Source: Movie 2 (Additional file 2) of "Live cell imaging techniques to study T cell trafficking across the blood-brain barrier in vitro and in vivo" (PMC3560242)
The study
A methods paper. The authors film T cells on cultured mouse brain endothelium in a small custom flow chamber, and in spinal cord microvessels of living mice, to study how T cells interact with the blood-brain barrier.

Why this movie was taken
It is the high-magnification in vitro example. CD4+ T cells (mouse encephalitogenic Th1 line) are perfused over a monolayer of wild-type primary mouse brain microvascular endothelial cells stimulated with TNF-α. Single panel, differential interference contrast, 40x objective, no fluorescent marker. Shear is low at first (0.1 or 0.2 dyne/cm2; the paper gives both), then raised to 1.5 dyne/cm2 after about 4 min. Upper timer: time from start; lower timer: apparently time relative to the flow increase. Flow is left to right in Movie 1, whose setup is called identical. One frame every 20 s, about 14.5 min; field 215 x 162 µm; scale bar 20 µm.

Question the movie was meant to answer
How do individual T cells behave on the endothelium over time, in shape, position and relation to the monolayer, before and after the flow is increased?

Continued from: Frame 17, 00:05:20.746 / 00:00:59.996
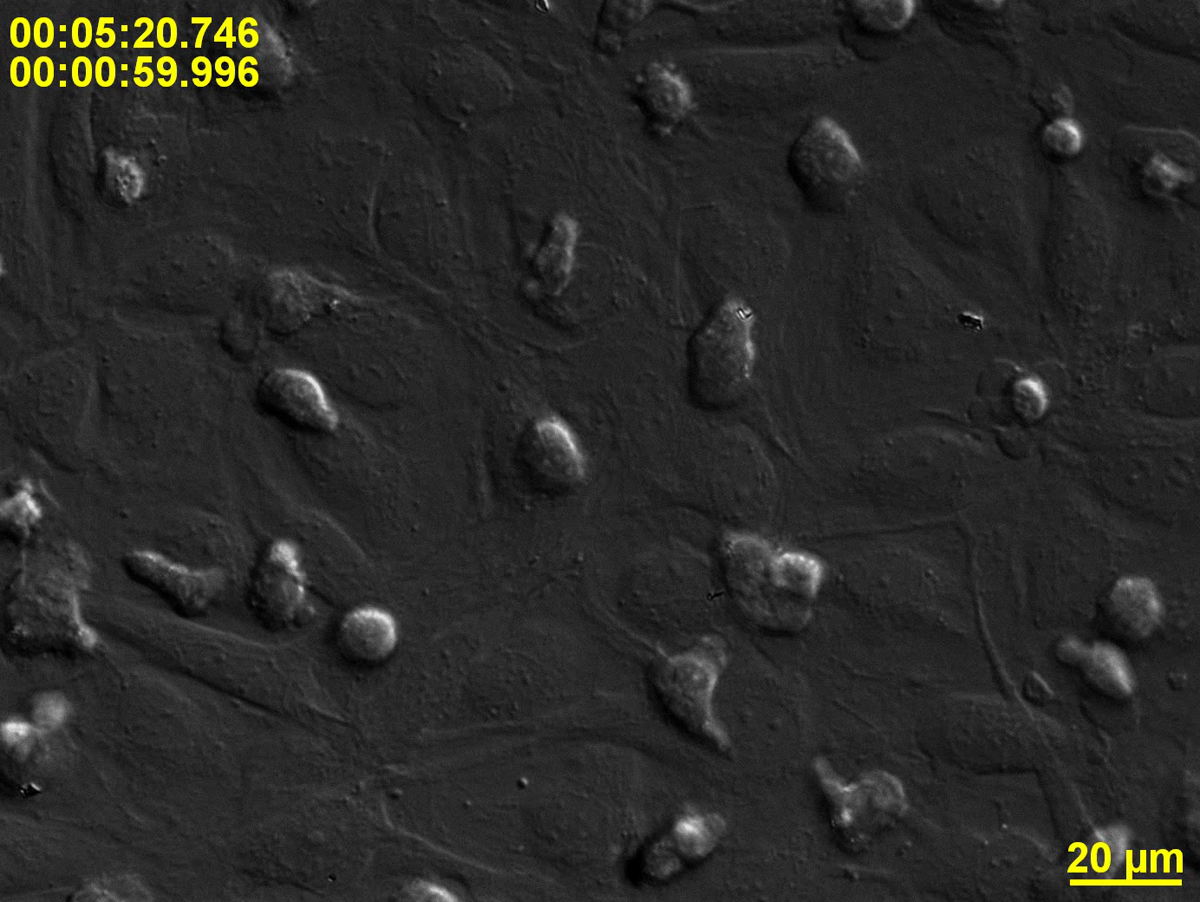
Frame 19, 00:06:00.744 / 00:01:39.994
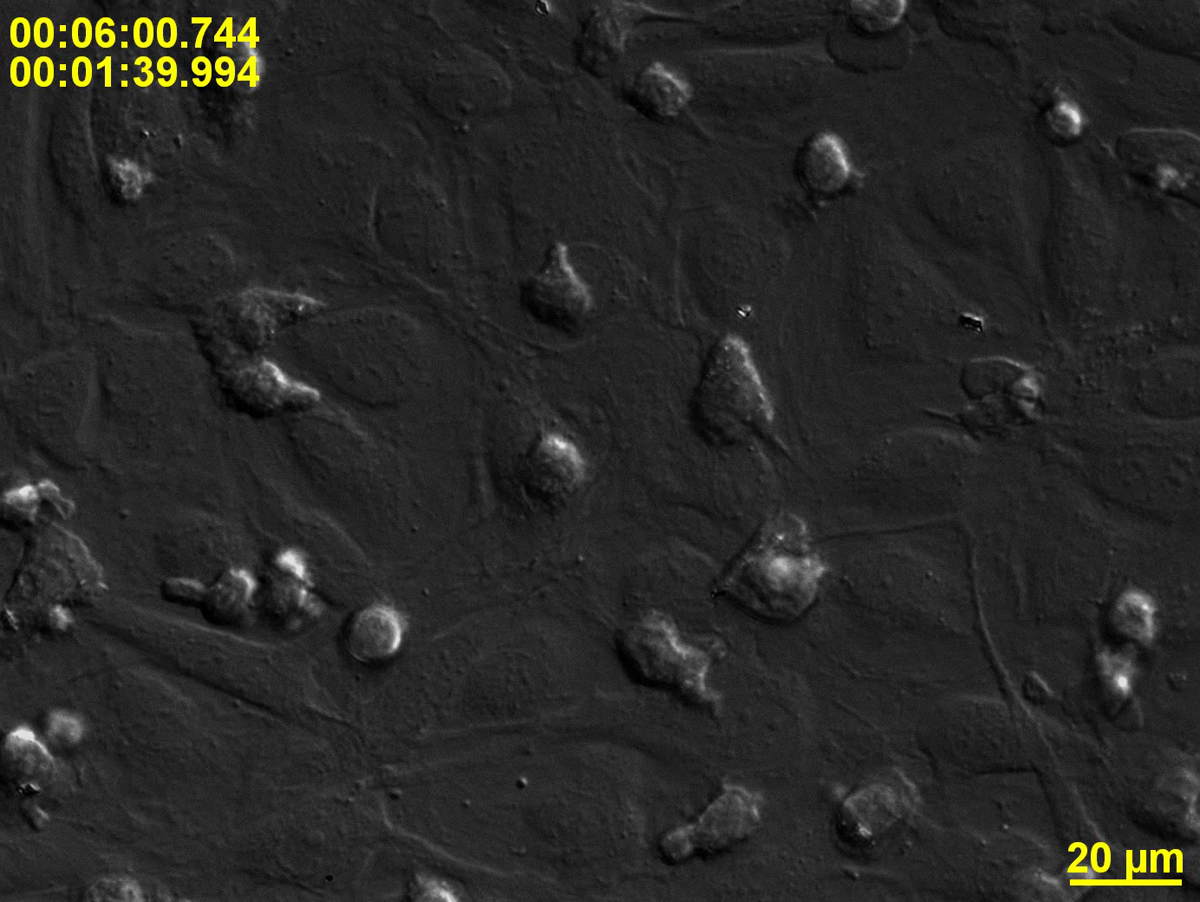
The endothelium still holds every focused Th1 cell that can be followed, and the case that some are starting to pass beneath it is now stronger. The petal-outlined cell at right loses most of its bright, raised body over 40 s, first shrinking and then leaving a low area with crisp, curved edges. The upper-right cell shows a similar small remnant beside a low, outlined area. Probably these cells are pushing flat protrusions under the endothelium and drawing their bodies after them; thin spreading on top remains possible, because DIC cannot place the membranes.

Others crawl above the layer in different directions. The left-central oval becomes a teardrop, then fans upstream with its narrow tail downstream, so drag cannot explain its advance. Its neighbour below rounds up at its downstream end and shifts about 6–7 µm downstream, trailing a thin rear, probably a uropod drawn in by myosin. The round disc barely moves, so cells under the same flow still differ in polarization.

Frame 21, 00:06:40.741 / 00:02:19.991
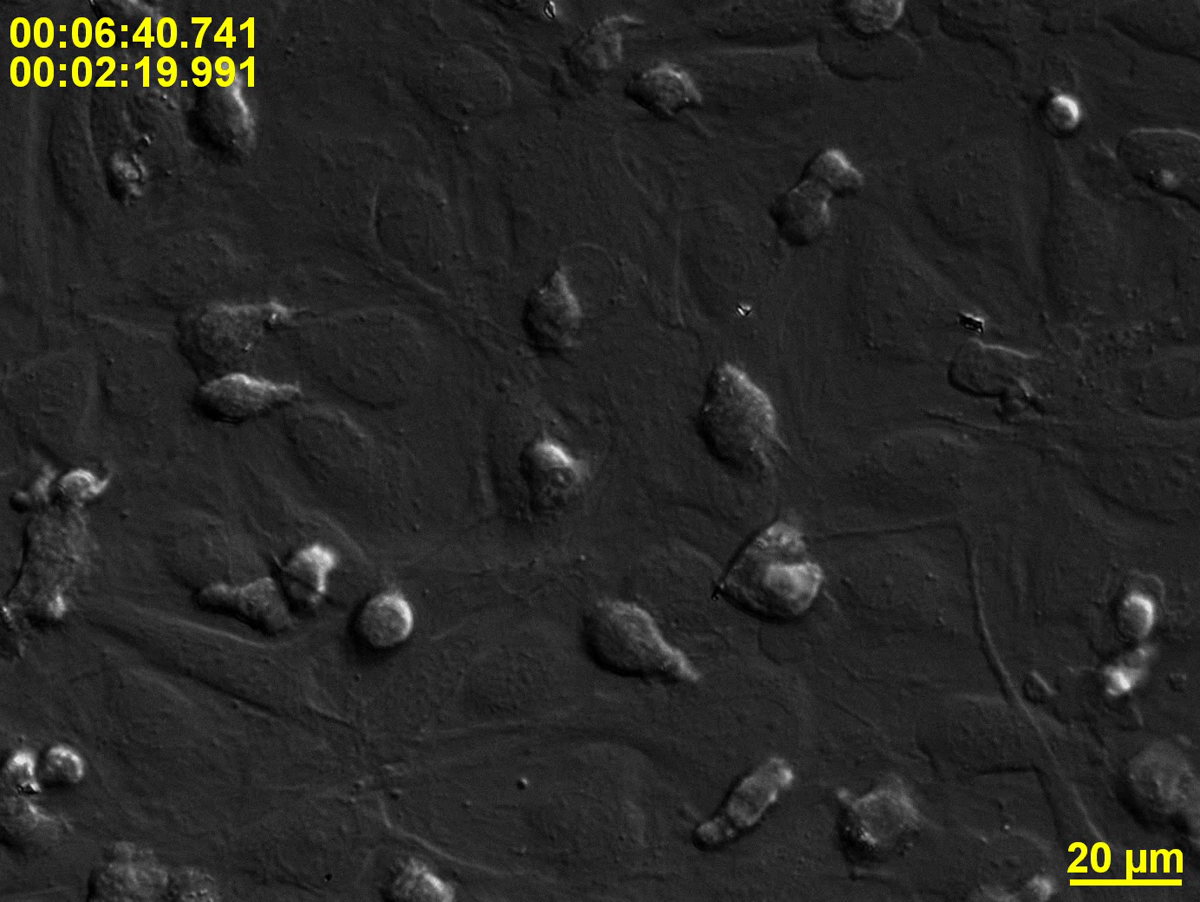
The candidate crossing at right now looks nearly complete. Over 40 s the petal-outlined Th1 cell loses its remaining raised, bright body, leaving only a flat, sharply outlined area, and the upper-right cell's bright remnant shrinks to a small spot beside its own outline. In succession these stages fit a cell pulling its body through after its leading protrusions. A position below the endothelium is now the likelier reading, though DIC still cannot prove it.

A third cell, between the upper centre and the small round cell, narrows into two joined lobes, one domed and one lower. It may be squeezing through a constriction, or simply drawing in its rear as it crawls.

Others keep crawling above the layer: the lower-central cell streamlines and advances about 7 µm upstream with its tail trailing, while the lowest elongated cell goes obliquely downstream, pulling its knobbed rear along. The round disc becomes oval, then round again, so its cortex is active without producing sustained polarity.

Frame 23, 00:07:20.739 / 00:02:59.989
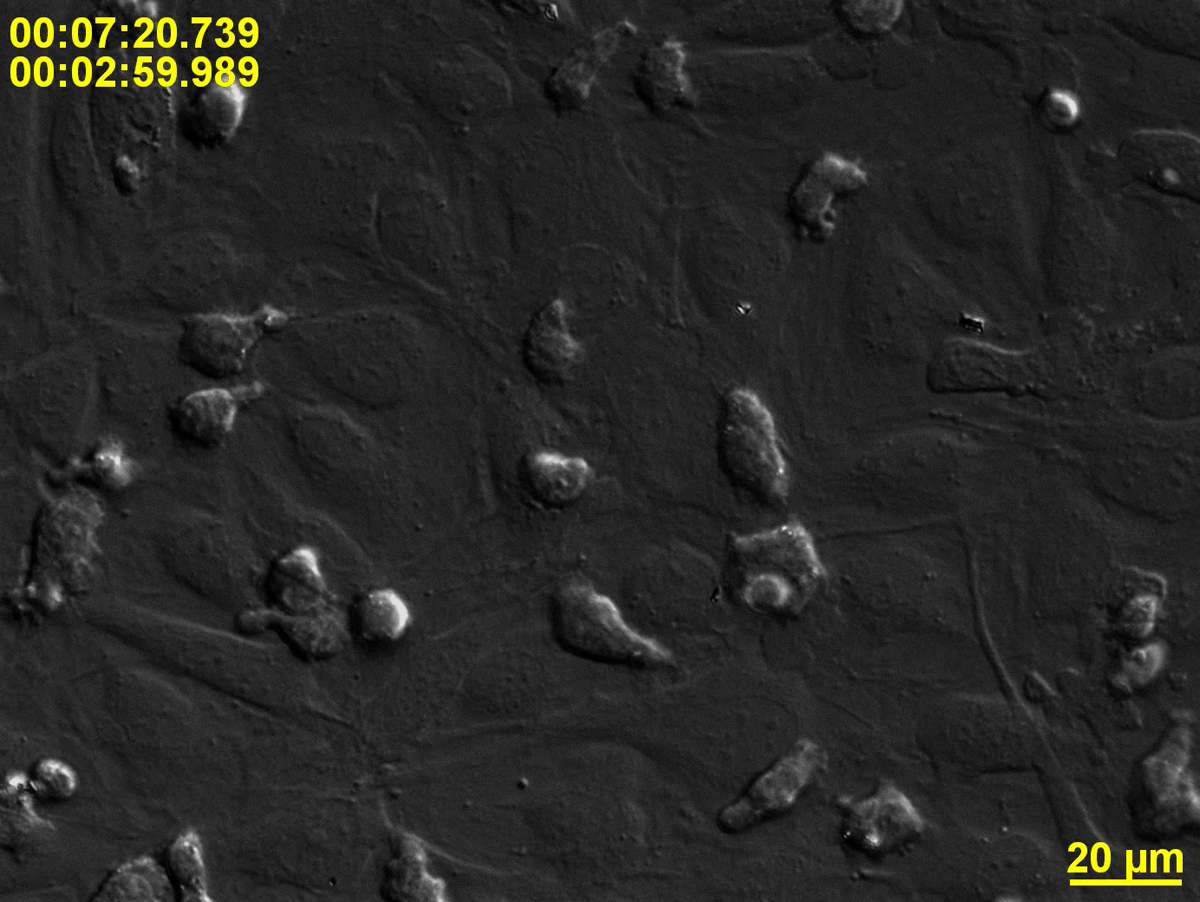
The Th1 cell that probably crossed at right is still migrating, now without a raised body. Over 40 s its flat outline changes from a lobed patch into a broad-fronted band and advances about 4 µm upstream. A cell working between the endothelium and its substrate would look like this: in other cocultures filmed by DIC, T cells under the endothelium are flattened and lose the dark rim they had on top (PMC5810271). A very flat cell on top remains possible. The upper-right outlined cell barely changes.

The two-lobed cell draws its lower lobe into a narrow, knobby tail while its upper body holds, so rear retraction during crawling now explains it better than squeezing through a constriction.

A new crossing candidate lies right of centre: its large dome shrinks to a small, ring-edged mound on a broad, low body, and a thin outlined patch, there for over a minute, extends from one side. This could be a body passing through a pore, or simply respreading.

Nearly 3 min after the flow-rise mark, followed cells still hold and crawl independently. A low granular cell beside the disc pours its body about 10 µm downstream, leaving a knobbed rear, probably a uropod, while the left-central cell continues another 6–7 µm upstream, just below its granular neighbour, itself now a teardrop.

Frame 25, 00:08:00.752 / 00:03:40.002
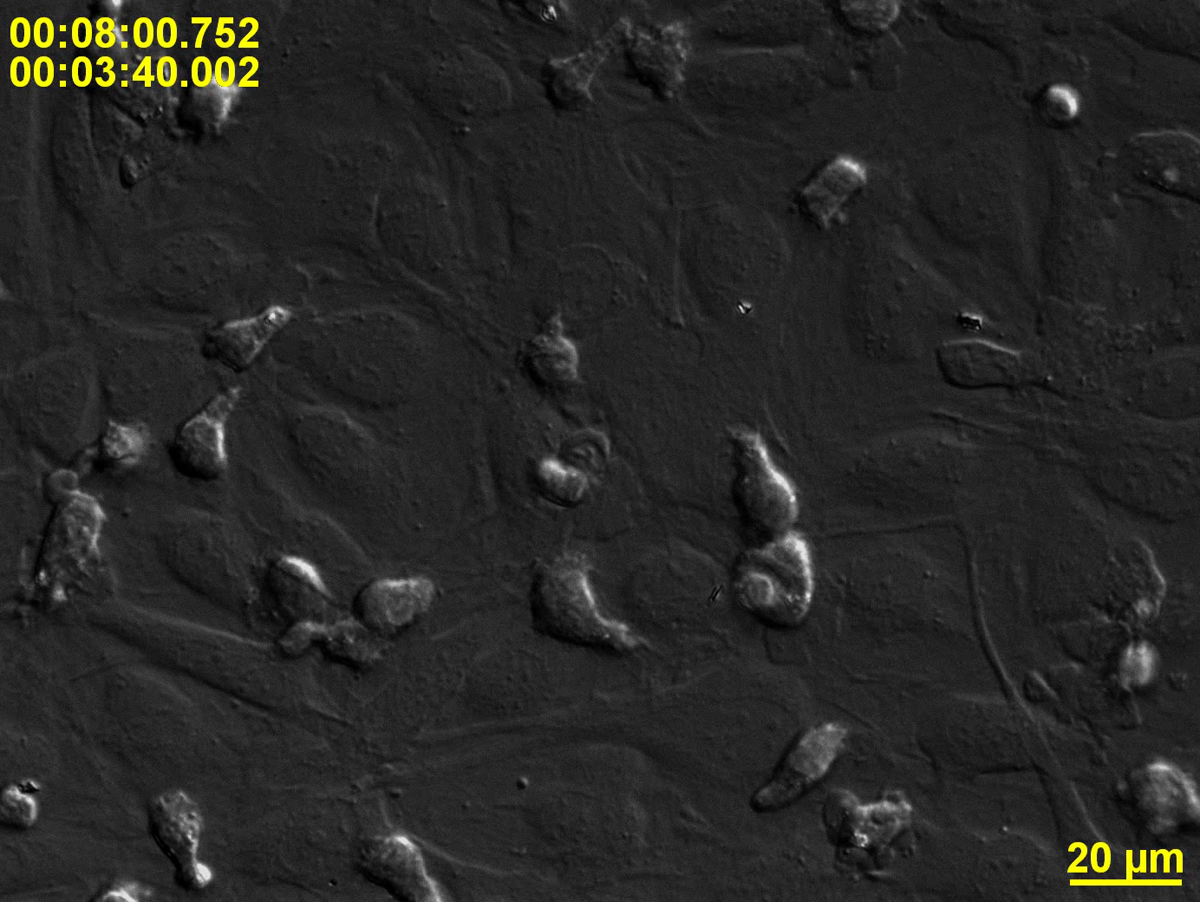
More Th1 cells join the crossing candidates. The central rounded cell's bright body shrinks while thin, curved outlines unfold beside it, first faintly and then clearly. The upper cell of the right-edge pair flattens from a raised body to a faint, outlined area joined to a small bright spot. Near the upper-left corner, a cell that has been dwindling since about 5:00 is down to a tiny remnant beside low, folded edges. All resemble stages of the probable crosser at right, so flat protrusions may be entering beneath the endothelium, but lamellae on top remain possible. That earlier cell retracts into a shorter, leaf-like outline, so its upstream advance pauses.

The right-of-centre candidate weakens: its broad body contracts around the persistent ring, favouring respreading and retraction over passage of the body. The two-lobed cell absorbs its tail into a compact oval, supporting rear retraction.

The long-static disc finally polarizes, sending out a downstream tip and then lengthening from about 9 to 13 µm. The teardrop withdraws its upstream front while its neighbour moves about 5 µm across the flow, so steering still looks cell-driven.

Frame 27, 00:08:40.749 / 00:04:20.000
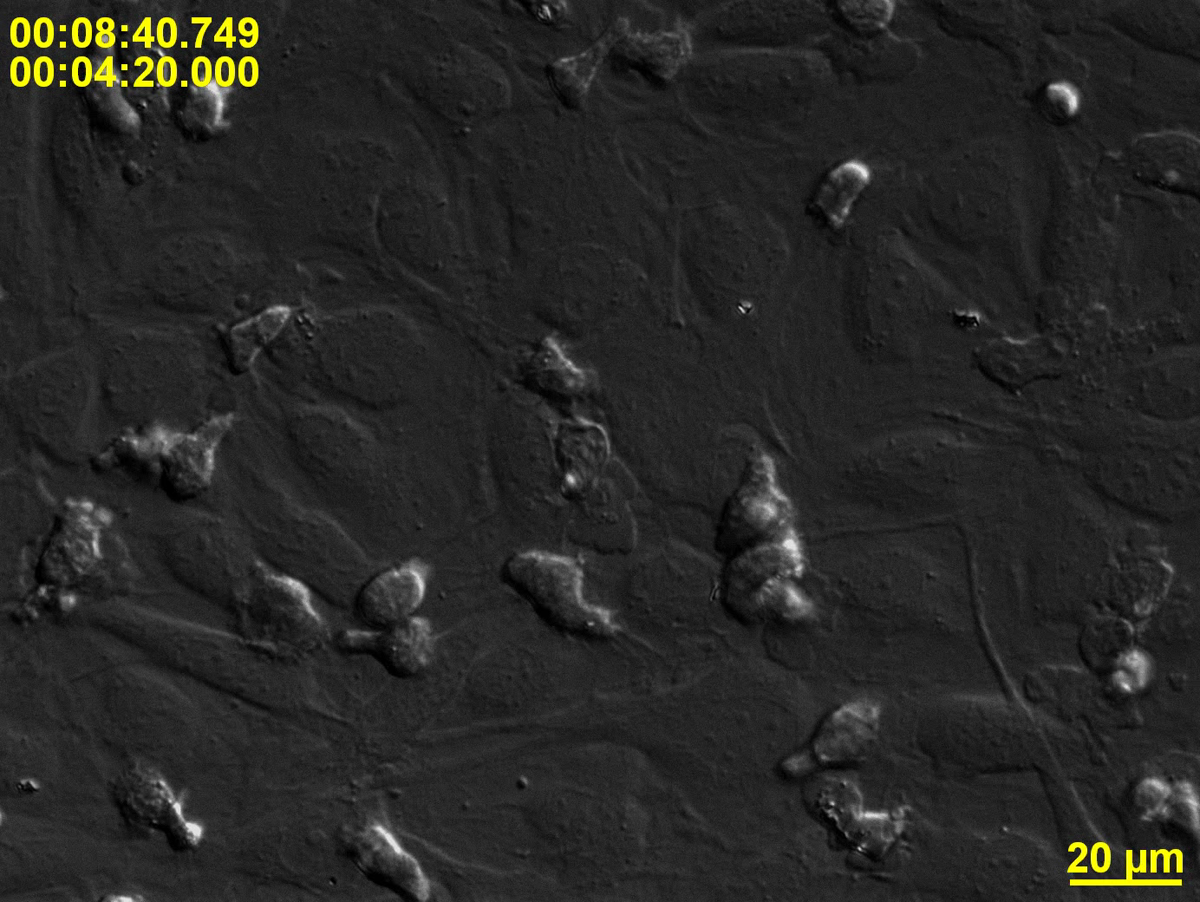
The central Th1 cell now joins the stronger crossing candidates. Over 40 s its bright body shrinks to a small spot, while its outlined area first enlarges and then extends across the flow as a thin, leaf-like sheet. This order, flat front first and raised body last, fits actin-rich protrusions under the endothelium followed by the body, though DIC still cannot exclude extreme spreading on top. Two others may be starting: the upper-left granular cell (the teardrop) lowers to a narrow, sharply rimmed body with faint new edges beside it, and a rounded outline appears beside the lower cell of the right-edge pair.

Right of centre, the folded, lobed body is several cells, because the upper-centre cell has crawled across the flow onto the pair. The folds are therefore partly overlap, not one cell remodelling; the pair's thin side patch persists.

The earlier probable crosser moves about 7 µm downstream in two steps, so its upstream advance was not a fixed course. Above the layer, a low cell left of centre travels about 10 µm downstream, gathering into a rounded body with a trailing knob, probably a uropod. No focused cell is seen swept away; the one lost at the lower-left edge slips out upstream, against drag.

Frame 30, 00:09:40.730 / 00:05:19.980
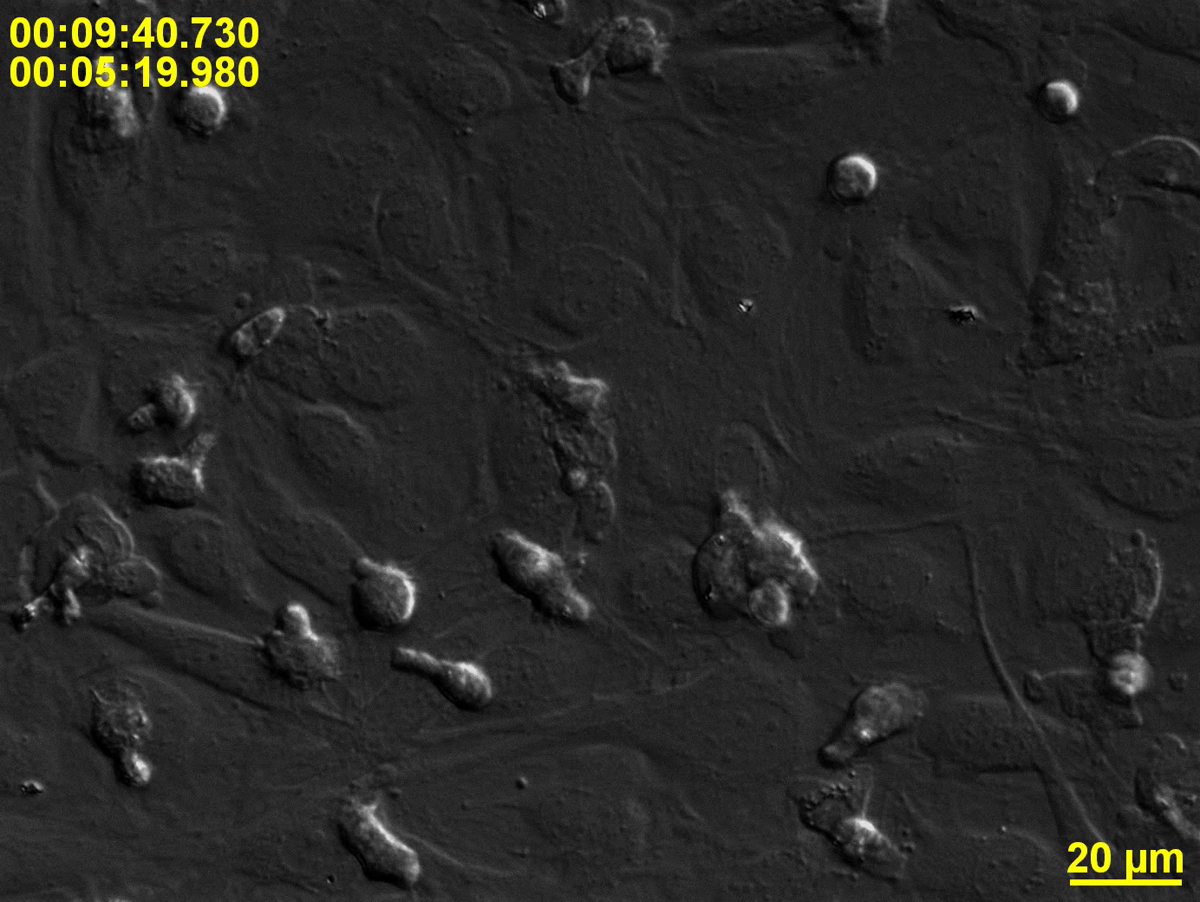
The endothelium is now taking up more crossing candidates. The Th1 cell near the upstream edge is faintly outlined beside its bright body by 9:00, then within 20 s loses most of its height and opens into broad, curved sheets around a small remnant. This again fits protrusions probing under the endothelium before the body follows, though spreading on top remains possible. The upper-left granular cell shrinks to a small, sharply rimmed remnant while rough, flat edges spread beside it, an earlier stage of the same sequence. The lower-right corner cell flattens similarly, but the field edge cuts it off.

Probable crossers keep remodelling: the central one withdraws part of its leaf-like sheet, the upper-right one broadens into an arched front, and the first one slides about 7 µm farther downstream as its outline fades into rough endothelial relief.

Above the layer, the close pair separates: the lower cell moves about 12 µm downstream behind a long tail, probably a uropod, while the upper one rounds up. The lower-left cell travels about 13 µm, mainly across the flow, with its knob trailing. The formerly two-lobed cell becomes a sphere yet stays attached, so losing polarity does not mean losing adhesion.

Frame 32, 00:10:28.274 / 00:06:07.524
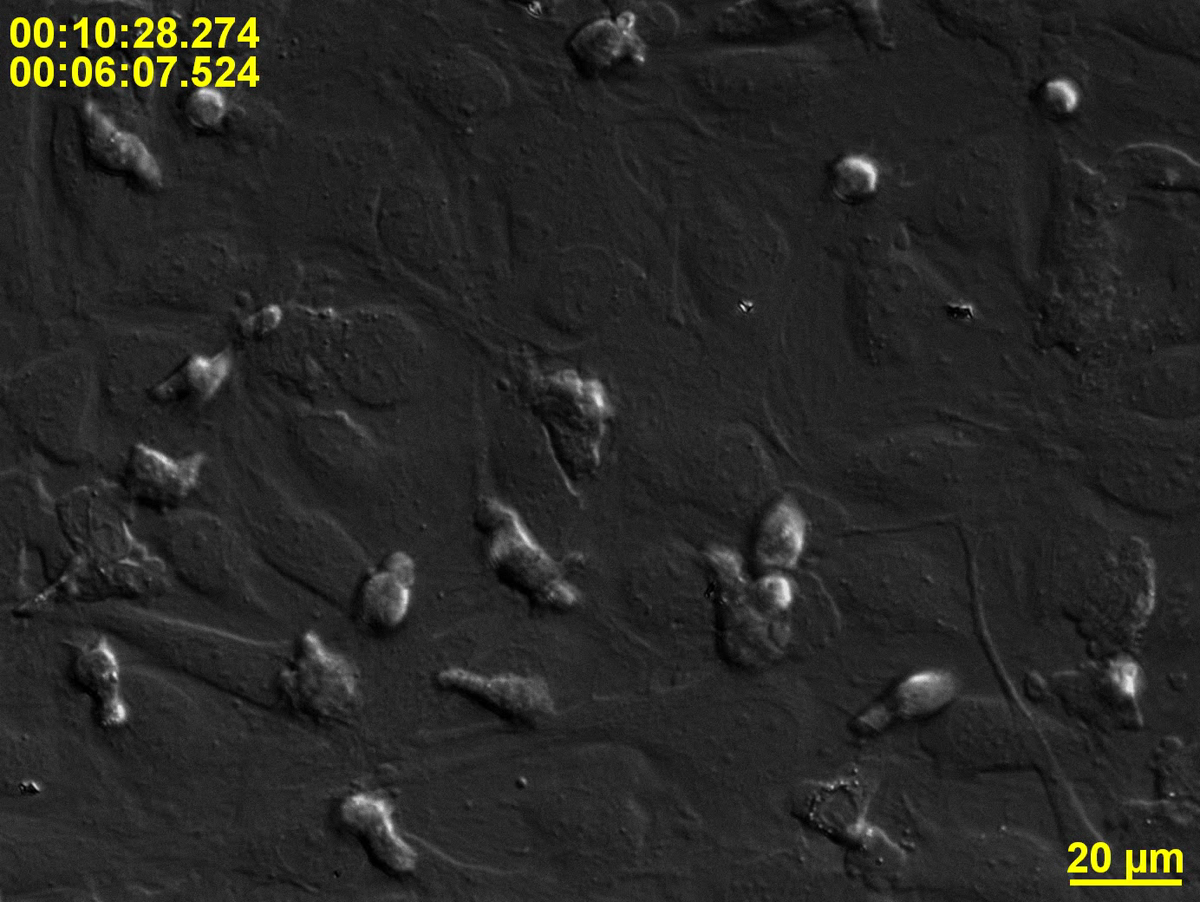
The endothelium's crossing candidates now diverge. The Th1 cell near the upstream edge loses its last raised remnant, leaving only a flat, folded outline. The upper-left granular cell follows, its remnant dwindling as fine folds appear in the flat area beside it. The central cell goes the other way, at least in part: its leaf-like sheet withdraws and a raised, bright body with a narrow tip stands in its place. Its upper neighbour has moved down onto it, however, so that body may be the neighbour's rather than a return of the central cell.

The cluster right of centre comes apart into a smooth oval, a round bright remnant and a low granular body. Its old thin side patch is drawn in, and a new curved outline appears on another side, beside the remnant, as if probing had shifted place. In other cocultures, 11 of 40 T cells trying to cross pulled pseudopods back from under the endothelium (PMC5810271). The lower-right cell shrinks to a small bright spot amid thin outlines, a new early candidate.

Above the layer, the tailed lower cell of the former close pair fans out about 9 µm downstream, while the lower-left one goes about 10 µm, mainly across the flow. Two round cells stay put, attached but unpolarized.

